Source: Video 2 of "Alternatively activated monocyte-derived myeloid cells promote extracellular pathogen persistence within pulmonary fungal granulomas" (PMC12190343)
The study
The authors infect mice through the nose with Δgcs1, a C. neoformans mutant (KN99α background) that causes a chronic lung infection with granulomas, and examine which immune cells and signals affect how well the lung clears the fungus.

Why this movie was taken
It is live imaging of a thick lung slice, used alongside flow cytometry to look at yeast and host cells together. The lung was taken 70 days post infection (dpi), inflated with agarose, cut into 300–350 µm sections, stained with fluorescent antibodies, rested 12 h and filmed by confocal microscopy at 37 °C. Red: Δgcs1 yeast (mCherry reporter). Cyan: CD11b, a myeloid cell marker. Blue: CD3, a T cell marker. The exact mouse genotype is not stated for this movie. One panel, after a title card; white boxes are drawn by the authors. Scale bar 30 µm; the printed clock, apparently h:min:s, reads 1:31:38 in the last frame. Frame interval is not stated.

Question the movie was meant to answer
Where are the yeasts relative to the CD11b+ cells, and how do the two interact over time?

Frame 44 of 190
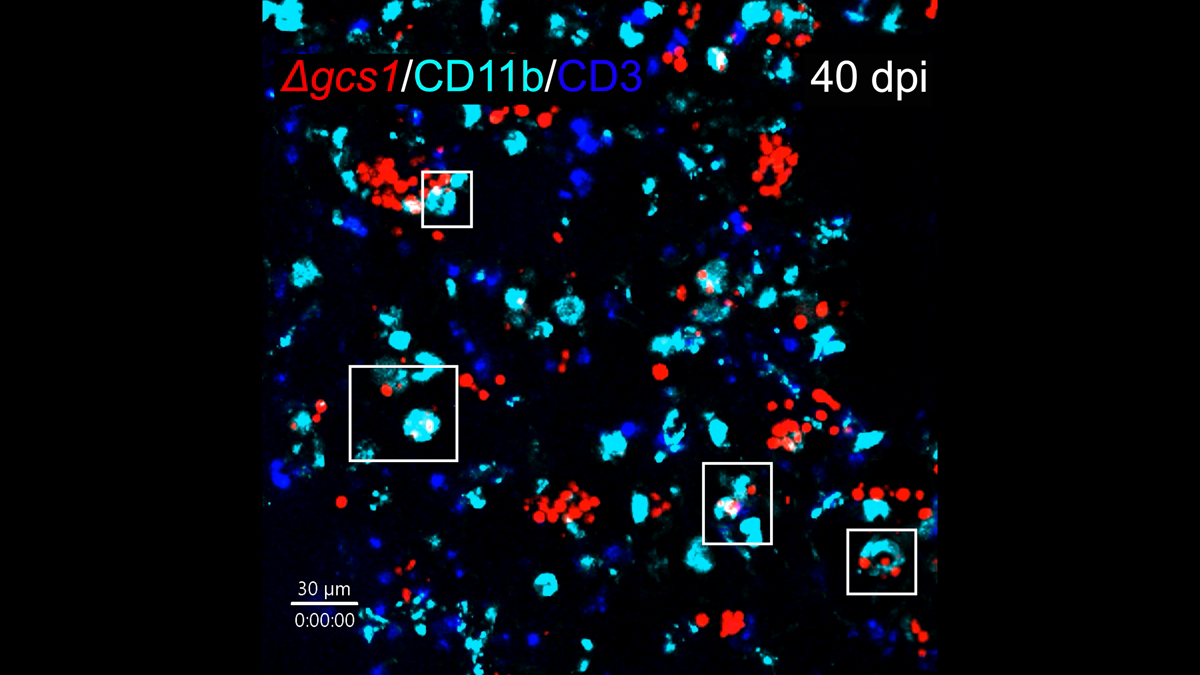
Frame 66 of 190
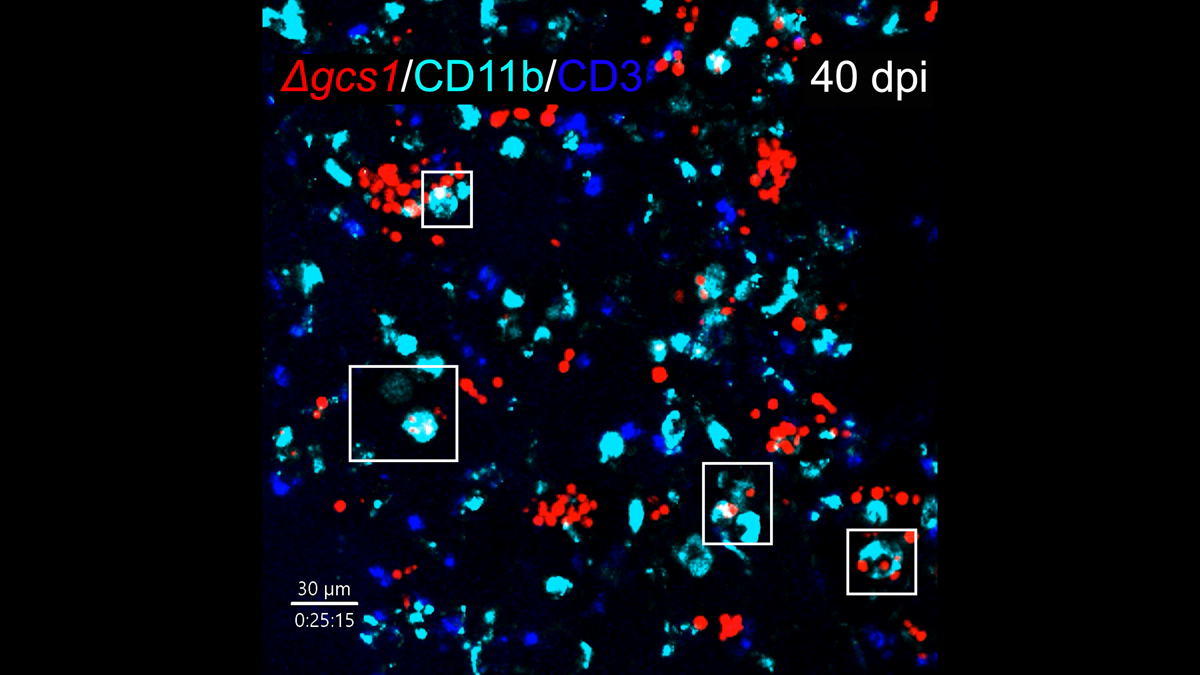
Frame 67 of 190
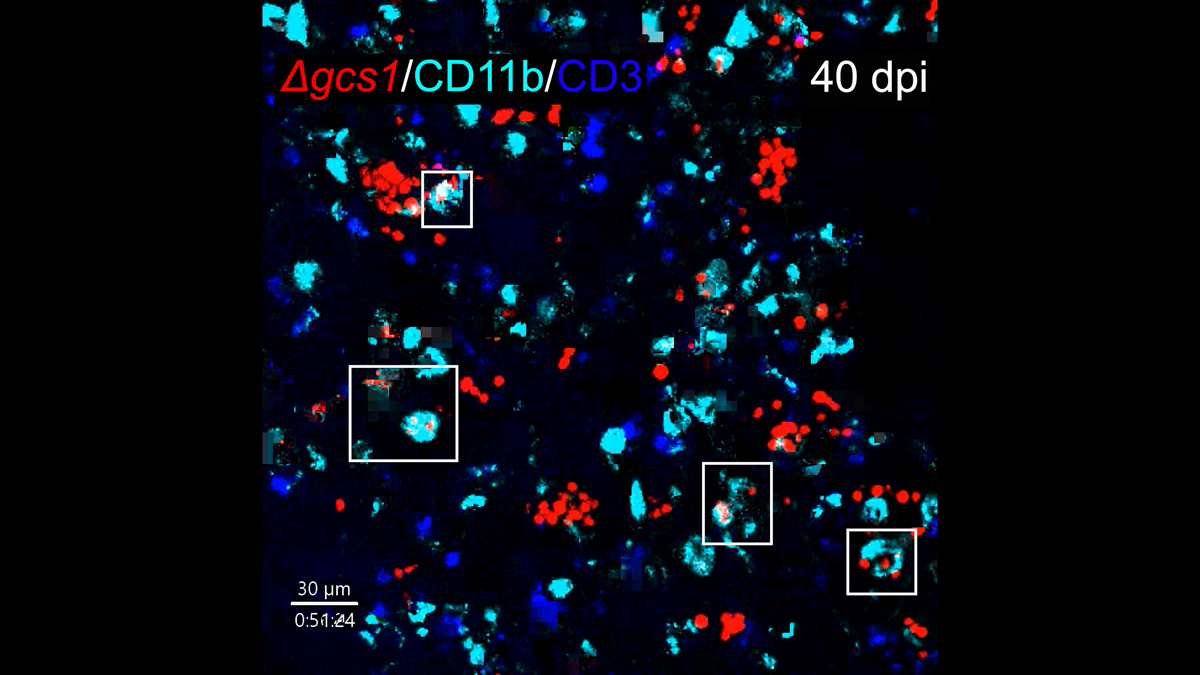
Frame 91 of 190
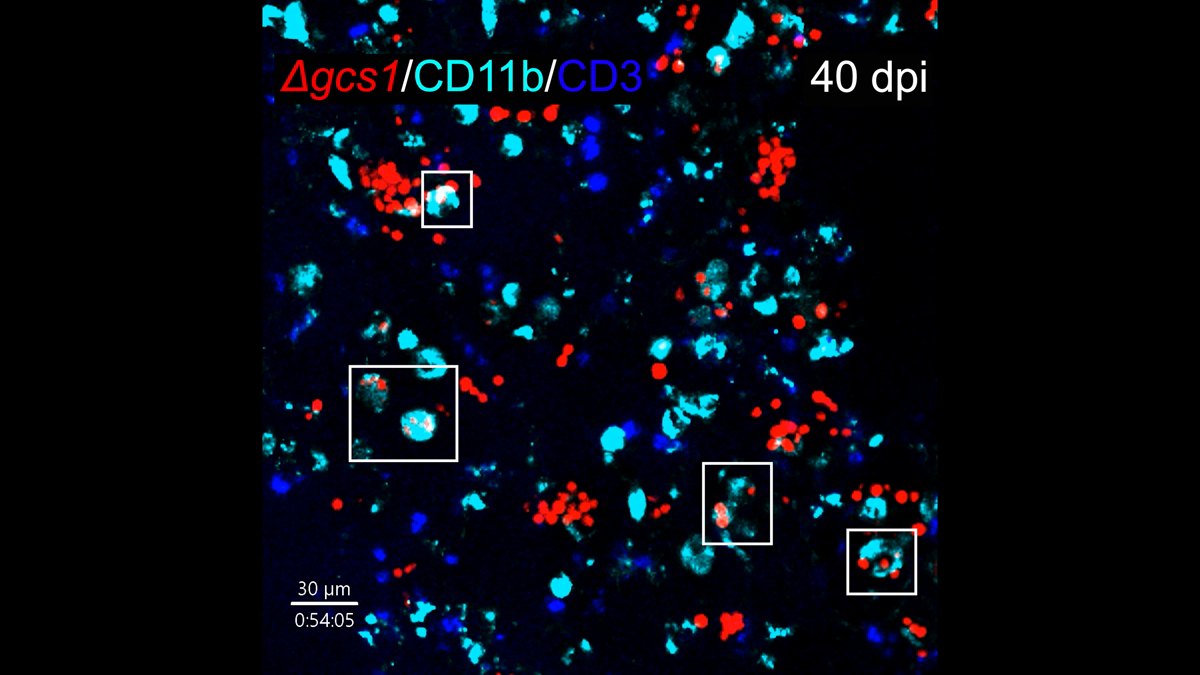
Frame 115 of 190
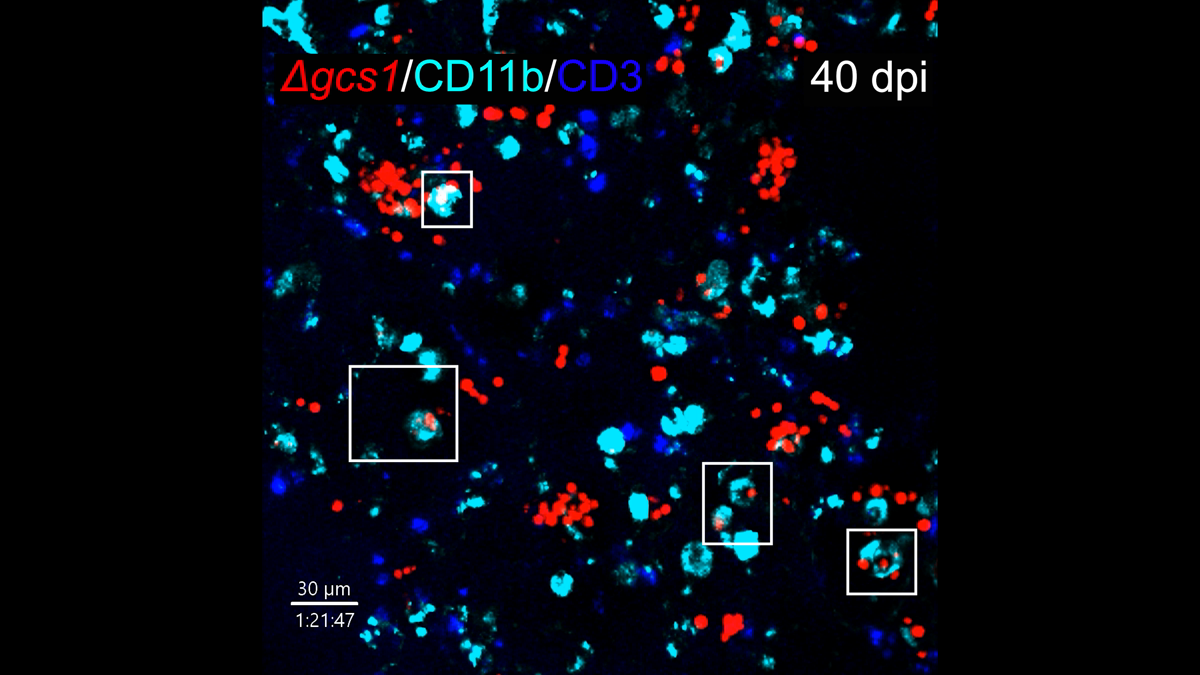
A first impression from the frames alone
Compact yeast clusters 20–30 µm across stay intact and nearly free of CD11b beside motile phagocytes. The clusters hold shape and place for 91 minutes with little CD11b inside, although CD11b+ cells crawl close by. Candidates are yeast packed in CD11b-low alveolar macrophages, daughters held together by shed capsule, or yeast filling a small airspace. Each implies a different reason for persistence: an intracellular niche, a physical barrier, or simply poor access.

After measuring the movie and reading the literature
Some yeast clumps sit still without myeloid cells
In one mouse lung slice at day 40, compact clumps of fungal yeast held their place for 90 minutes, but only three of five measured were almost free of CD11b immune cells and, taken together, the five avoid those cells no more than chance placement would.

The main test came out against the idea that the clusters keep immune cells out. Three of five yeast clusters in the day-40 field are almost free of CD11b (0-1.2% of yeast pixels), but two carry 16.5% and 10.3%, more than yeast in general (7.7%). When each cluster's shape is dropped at random in the tissue, none of the five is significantly empty, and together they show 4.0% overlap against 6.6% expected, p = 0.30. Five clusters cannot exclude a modest effect, but the movie does not show one.

What is seen is simpler. Yeast are grouped: they have about four times more close neighbours than random points. The two clearest clusters, each about 30 µm long, keep their shape, and their 21 tracked yeasts move a median of about 2 µm. Isolated yeasts are equally still, so this is what a non-motile organism does. Upper left is less stable (correlation 0.63), and the bottom group is smaller than stated.

Video 1 adds capillaries and a genetic CX3CR1 reporter in another day-40 field. Its largest cluster is nearly free of host signal, but it is 1 of 8; the other seven are unremarkable. Because the reporter is genetic, failed antibody entry cannot account for the missing CX3CR1 signal in that one cluster. I first favoured yeast filling airspaces. That is plausible by eye but not supported: 1 of 8 clusters touches lumen more than chance. The test also missed a case visible by eye, so it settles nothing.

The best account is therefore ordinary: mostly extracellular, non-motile yeast in local groups among sparse CD11b+ cells. The extracellular part rests on the paper's flow cytometry of other lungs, not on staining of these clusters. Alveolar macrophages, a capsule barrier, common descent and an airspace location remain untested, because no movie carries the needed markers.

The paper already says most yeasts lie outside CD11b+, CD11c+ and CX3CR1+ cells and its authors box the largest cluster in Video 1; it does not describe cluster stability in the passages read. Yeast in mouse alveoli and clusters in brain are also reported. One lead remains: at 70 dpi clumping is weaker, 1.55 times random even after matching yeast number, and random-like in the yeast-rich half. With one field per time from different regions, this is a question rather than a result. Interest is low.

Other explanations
1. Active exclusion or a capsule/matrix barrier: about 10%. For: 3 of 5 clusters empty; the largest Video 1 cluster is host-poor (1 of 8). Against: pooled p = 0.30; UL and MR contain CD11b signal. 2. Yeast packed in CD11b-low alveolar macrophages: about 10%. For: no alveolar macrophage marker in either 40 dpi movie. Against: UR and LC are about 30 µm long with irregular outlines, larger than one ordinary macrophage (established knowledge; a giant cell is not excluded); flow yeast are GXM-accessible and CD45-, although 38-48% of the very rare GXM-shielded mCherry+ events are CD45- (read by eye from Fig. 5b). 3. Yeast filling a small airspace as the reason for poor access: about 10% as the main cause; visually plausible in Video 1, not supported by measurement, Video 2 has no CD31 or epithelial stain. 4. Failed antibody penetration: about 5%. Against: CD11b stains within UL and MR, and the genetic CX3CR1-GFP is also absent from the largest Video 1 cluster (0.001); the latter speaks for 1 cluster in another field. 5. Agarose and slice culture restricting cell or yeast movement: affects stillness in any reading, cannot be tested here.

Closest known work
Nearest: PMC12190343 (source, opened) - same yeast outside myeloid cells; left as new is only the measured stillness and grouping of clusters. PMC11005363 (opened) - thick-slice imaging at 7 days shows cryptococci in mouse alveoli and airways, and clusters in brain; fixed tissue, other strain and time. PMC11796415 (opened) - several C. neoformans in alveolar spaces without immune response at 10 days, phagocytosed later; histology, clinical isolate. PMC9202370 (opened) - slow-growing mutant with chronic granulomas; returned passages do not treat yeast clusters. PMC1466548 and PMC2044542 (original Δgcs1 papers) could not be opened, so clusters may already be described there.

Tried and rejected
Airspace filling as the committed explanation: withdrawn after checks. My earlier statement that higher density at 70 dpi would itself lower the clumping ratio: wrong, thinning leaves it unchanged. A check counts at 40 dpi: box outlines counted as yeast, redone in a check. Pooled contact for clusters of at least 8 tracked yeasts (0.04 against 0.15 random): contains only UR and LC, omits UL and MR, so not used as evidence of exclusion. Matching Video 2's 40 dpi field inside Video 1's: no match above 0.4, without a positive control, so whether both come from one slice is unresolved. Larger frame-to-frame changes at frames 67-68 and 85-86 do not affect the conclusions.

